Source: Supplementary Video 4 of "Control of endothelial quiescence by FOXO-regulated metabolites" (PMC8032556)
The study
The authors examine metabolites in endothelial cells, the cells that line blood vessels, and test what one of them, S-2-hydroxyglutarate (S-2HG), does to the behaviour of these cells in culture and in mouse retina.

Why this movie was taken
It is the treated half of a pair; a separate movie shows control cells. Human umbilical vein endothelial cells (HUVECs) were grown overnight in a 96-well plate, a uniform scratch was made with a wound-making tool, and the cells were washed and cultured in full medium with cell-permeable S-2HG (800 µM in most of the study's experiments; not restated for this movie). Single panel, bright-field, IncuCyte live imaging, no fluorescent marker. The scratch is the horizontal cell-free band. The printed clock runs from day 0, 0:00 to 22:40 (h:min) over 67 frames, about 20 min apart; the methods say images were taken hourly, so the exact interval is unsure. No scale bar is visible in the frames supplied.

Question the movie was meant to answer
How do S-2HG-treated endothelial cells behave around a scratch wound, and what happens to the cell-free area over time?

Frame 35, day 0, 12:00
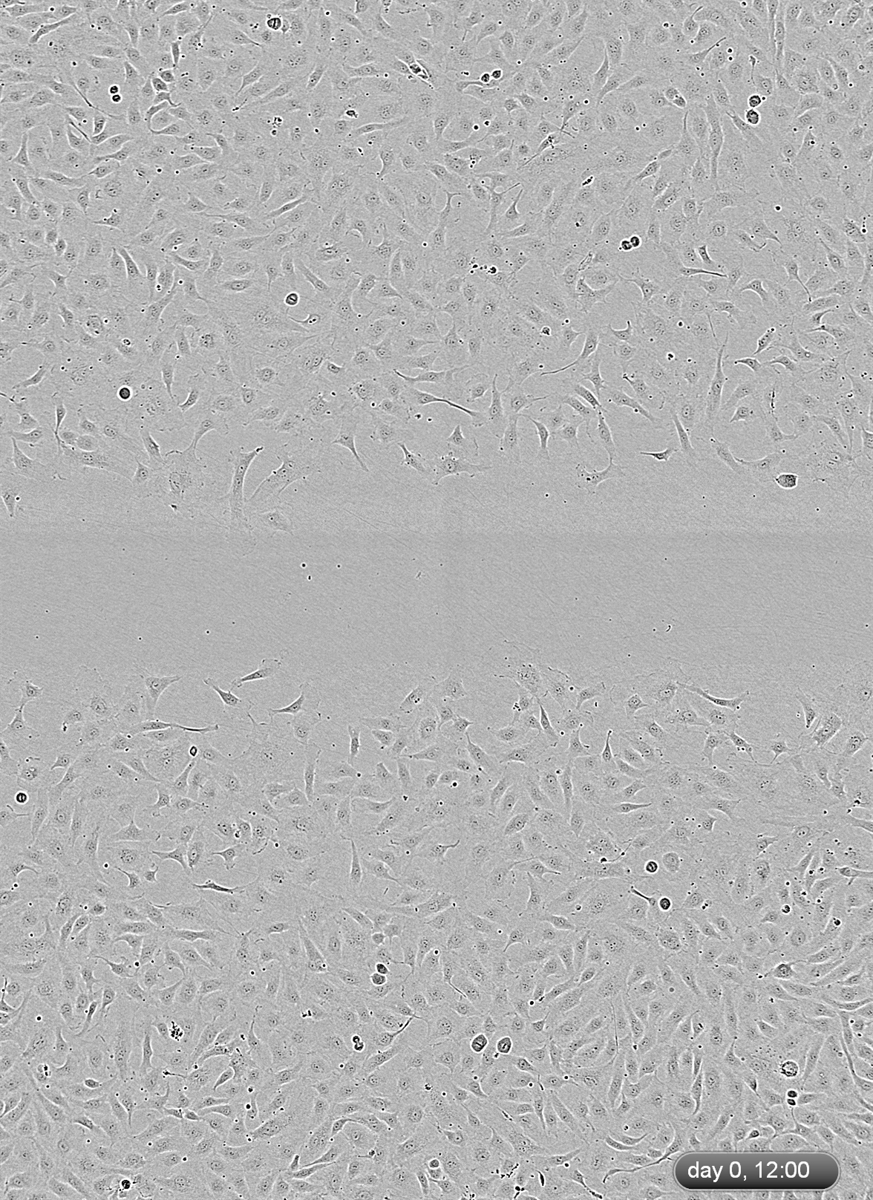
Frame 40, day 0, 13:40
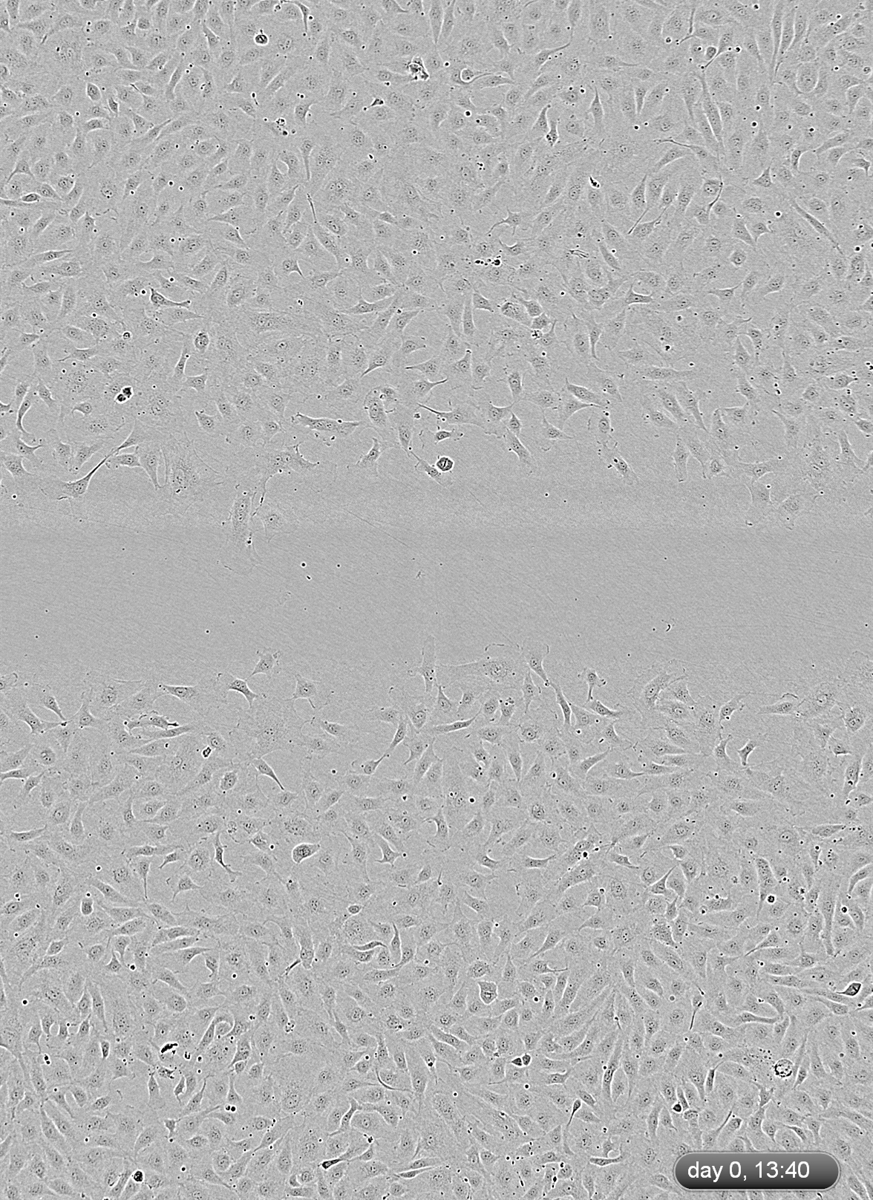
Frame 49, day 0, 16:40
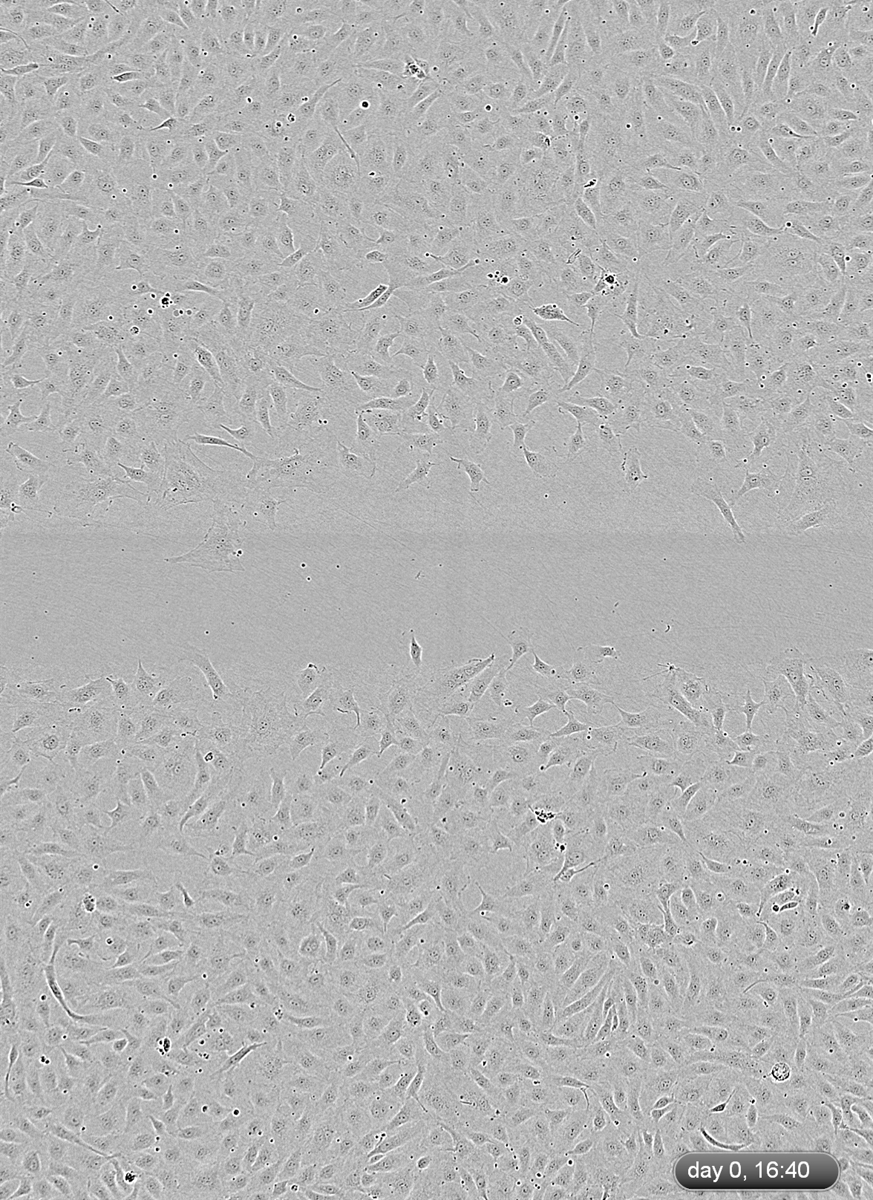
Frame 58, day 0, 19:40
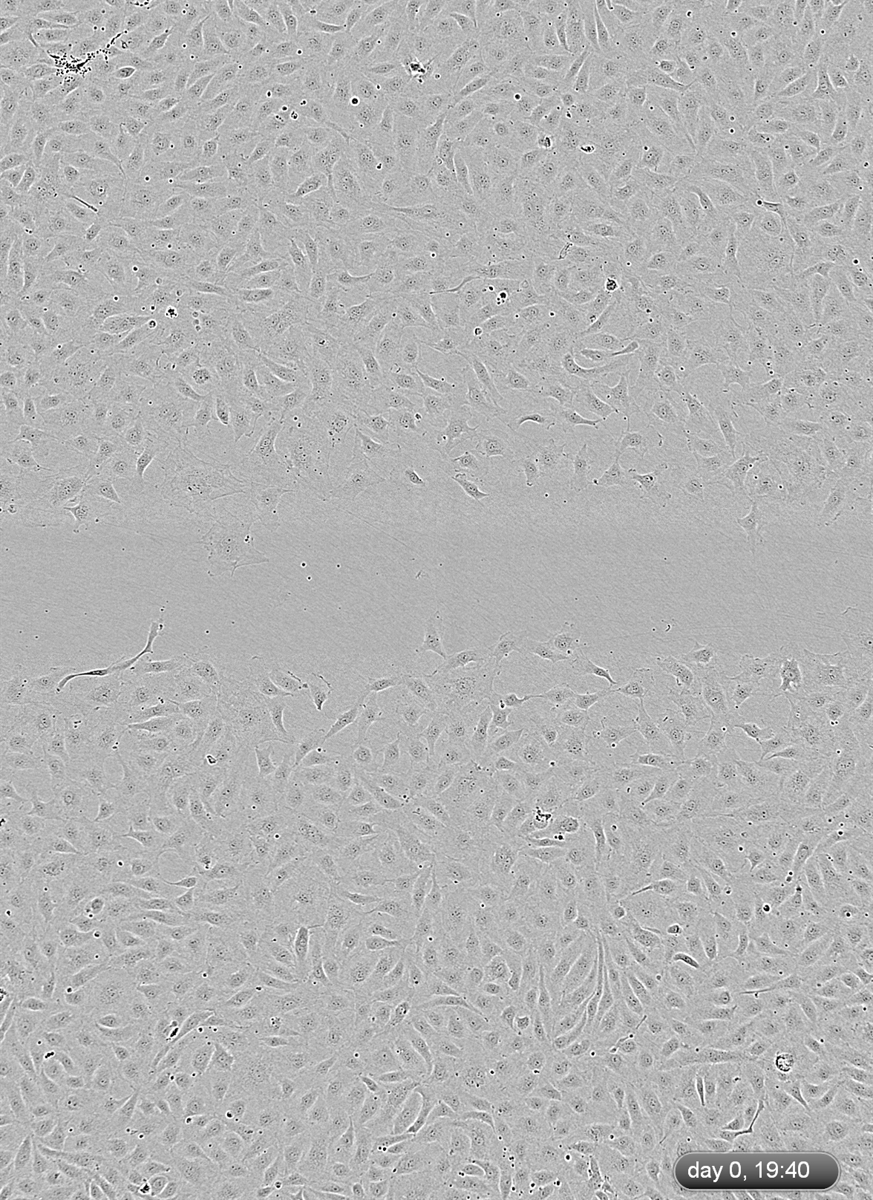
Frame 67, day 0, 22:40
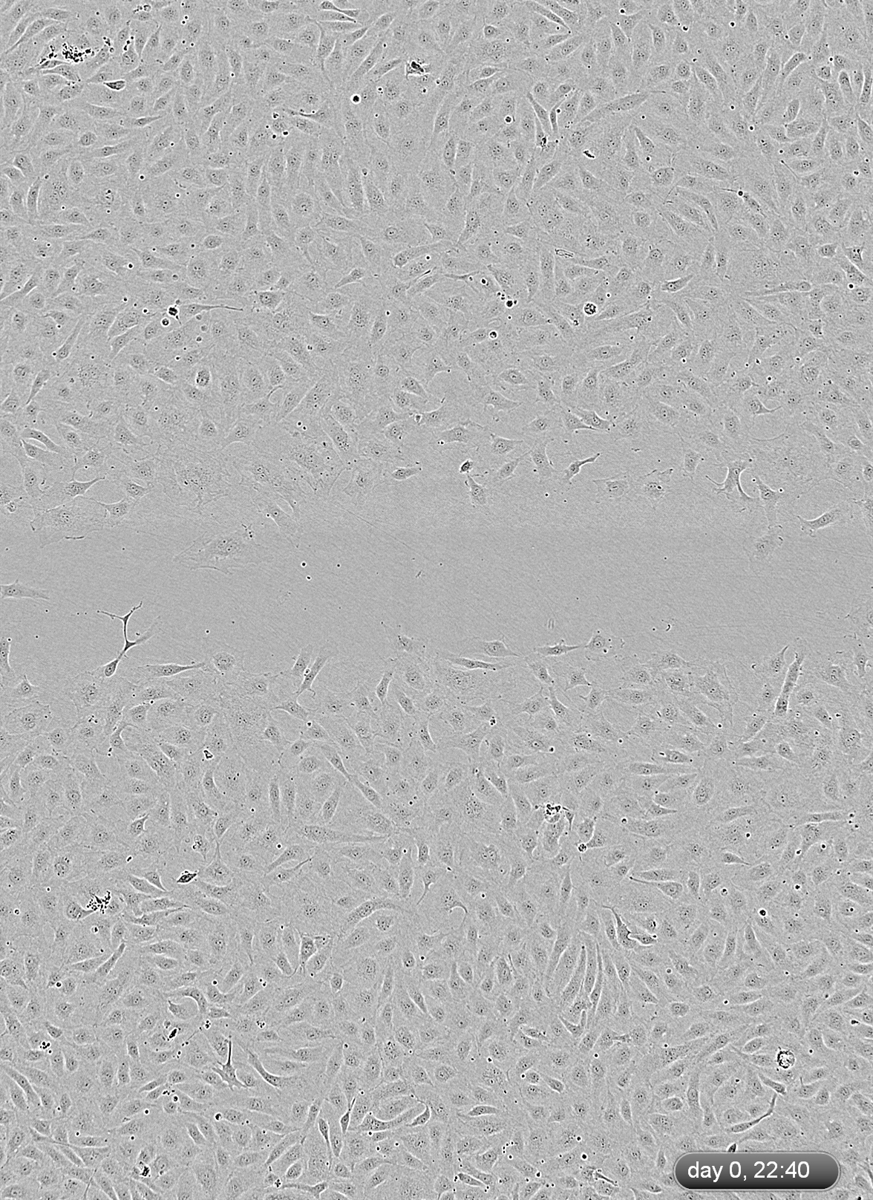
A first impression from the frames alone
An isolated cell in the open wound also becomes nearly stationary, so the quiet state may not need neighbour contact. Frames: the foremost upper-edge cell stays spread and isolated from about 14:20 to 22:40, changes outline slightly, and is hardly displaced although it has free space ahead and beside it. Earlier single cells reshaped and moved within 20-40 min. Inference: if contact inhibition caused the late quietening, a cell without neighbours should be the last to stop. Its stillness favours a cell-autonomous loss of persistence, contractility or adhesion turnover. This is one cell, and a slender lower-edge cell remains active to the end, so the state is not uniform.

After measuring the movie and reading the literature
Metabolite slows even well-separated cells, reversibly
One spread cell in the wound gap did stop travelling but proves little by itself; nuclei tracked in the paper's separate, sparser cell-cycle movies show endothelial cells slowing about threefold relative to control on S-2HG even far from labelled neighbours, and speeding up again after washout.

The evidence against comes first. Of four cells in the treated wound gap late in the movie, only one stays put; a right-hand cell moves about 7 px per 20 min, and two others also move. Treated cells at the wound edge are also less quiet than those inside the sheet. The single cell therefore cannot carry the first reader's conclusion.

The cell's lack of travel is real. Its nucleoli end 4.9 px from their start after about seven hours, frames 45-67, once drift is removed. But it is not inert: it extends, withdraws and re-forms processes throughout. Nor is it fully alone: thin processes reach the sheet or a neighbour at frames 49-52 and from about 57. A control cell of similar flat form is also slower than its surroundings, though over twice as fast as this one.

The needed test was sparse cells with and without the metabolite. The paper's cell-cycle reporter movies provide one. I linked nuclei from frame to frame, dropping frozen frames and stage jumps. Treated nuclei begin near control speed (10.4 against 12.2 px per frame), slow by 16-24 h (6.7 against 14.8) and reach 4.5 against 12.6 at 36-48 h. Restricting to G0/G1-coloured nuclei with no labelled neighbour within 70 px leaves 4.0 against 12.6 (94 and 117 links). The treated field is the sparser of the two, so crowding is a poor explanation. After the labelled wash, treated speed stays low at first, then returns to 12.6 against 12.3 in control during frames 72-104. That recovery argues against senescence or damage as the main cause.

What is seen: slower movement, away from labelled neighbours, and recovery. What is untested: the molecular cause, the influence of unlabelled cells, and variation between wells, since each condition is one field. The movies hint that the parked cell lost direction rather than protrusion, but that is one cell.

The paper reports reduced motility by 12 h wound closure and shows that the proliferation arrest reverses. I did not find speed over time, isolated cells or recovery of movement in the passages and figures read. Its model, in which dense culture raises 2HG and 2HG then imposes quiescence, predicts that added metabolite should act without contact. Inhibition of related dioxygenases is known to impair endothelial migration. The result is thus a modest extension.

Verdict: observation partly right; its stated evidence weak; its broad idea supported by other movies, at the level of two treated fields against two controls.

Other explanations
1. Contact or crowding causes the late quiet. Against: isolated labelled nuclei slow threefold relative to control and the treated field is sparser. For: interior scratch cells are quieter than edge cells; unlabelled cells cannot be seen. About 15% as the main cause; a partial contribution is likely.
2. The focal cell is a pre-existing large flat cell, slow by type. For: a control flat four-nucleolus cell moves 4.2 px/20 min against 6-7 px for tracked control patches; at 16-24 h isolated red treated nuclei still moved 9.2 px/frame [6.6-10.8], so full stillness at 15-22 h is exceptional (different movie and scale). Against: that control cell is over twice as fast. About 40% as a contributor for this one cell.
3. Tethering of the focal cell: intermittent thin contacts. About 15%.
4. Toxicity or senescence. Against: speed recovers after wash; the paper finds no rise in SA-beta-Gal or cleaved caspase-3. For: labelled nuclei fall about 25%. About 10%.
5. More G0/G1 cells, and G0/G1 cells are slower. Partly real (control red 11.9, green/yellow 17.0 at 36-48 h) but red-only comparison keeps the difference.
6. Shared handling or a medium-change effect. Control carries the same frozen interval at f51-57 and shows no matching low-then-recover course; both speed up for a time near f66-72. About 5%.
7. Complete loss of contractility or protrusion. Against: edges keep retracting and re-forming.

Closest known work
PMC8032556 (source, passages and figures opened): same drug, cells and movies; reports less wound closure at 12 h and reversible proliferation arrest. Left as new: time course of nuclear speed, slowing in isolated and G0/G1-only nuclei, and recovery of speed after wash.
PMC3895861 (passages opened): DMOG, an inhibitor of related dioxygenases, impairs endothelial migration off spheroids over hours with lower front Rac-1. Different drug and cells; washout recovery not seen in the passages read.
PMC4859482 (passages opened): monolayer endothelial cells rest, sparse ones migrate; no S-2HG.
PMC13362034 (passages opened): multinucleated HUVECs have lower cytoskeleton and adhesion gene sets; a lead for the flat-cell rival.
PMC6600637 (listing only): IDH1 R132H lowers growth and motility in glioblastoma cells; opposite 2HG enantiomer, tumour cells.
Two late searches on 2HG, endothelium and motility gave no closer paper.

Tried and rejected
Withdrawn: my earlier statement that wound-edge patches slow like the rest. It relied on an acceptance rule and included debris; without it, edge cells are less quiet.
Gap area by texture was threshold-dependent. Automatic tracking of the control flat cell failed (NCC 0.16-0.17); it and the right gap cell were read by eye. Patch tracker accepts a minority of seeds and favours slow objects. The edge mask in a check failed (n=0) and was replaced by fixed bands in a check. Frames 51-57 of both FUCCI movies are frozen copies; the zero speed at 50-60 h in a check is that artefact. FUCCI fields jump by up to 30 px, so many frame pairs were dropped and bins hold 2-15 pairs; intervals resample frame pairs, not wells. Mirrored-frame chance linking is 24-44% at this cut-off, against 79-99% real links, so the longest steps may include false links. In the wash bin only 2 treated and 3 control pairs remain. Frame 65 displacements in the scratch movie are a field jump. No usable scale bar; speeds differ in scale between movie types and are compared only within type.

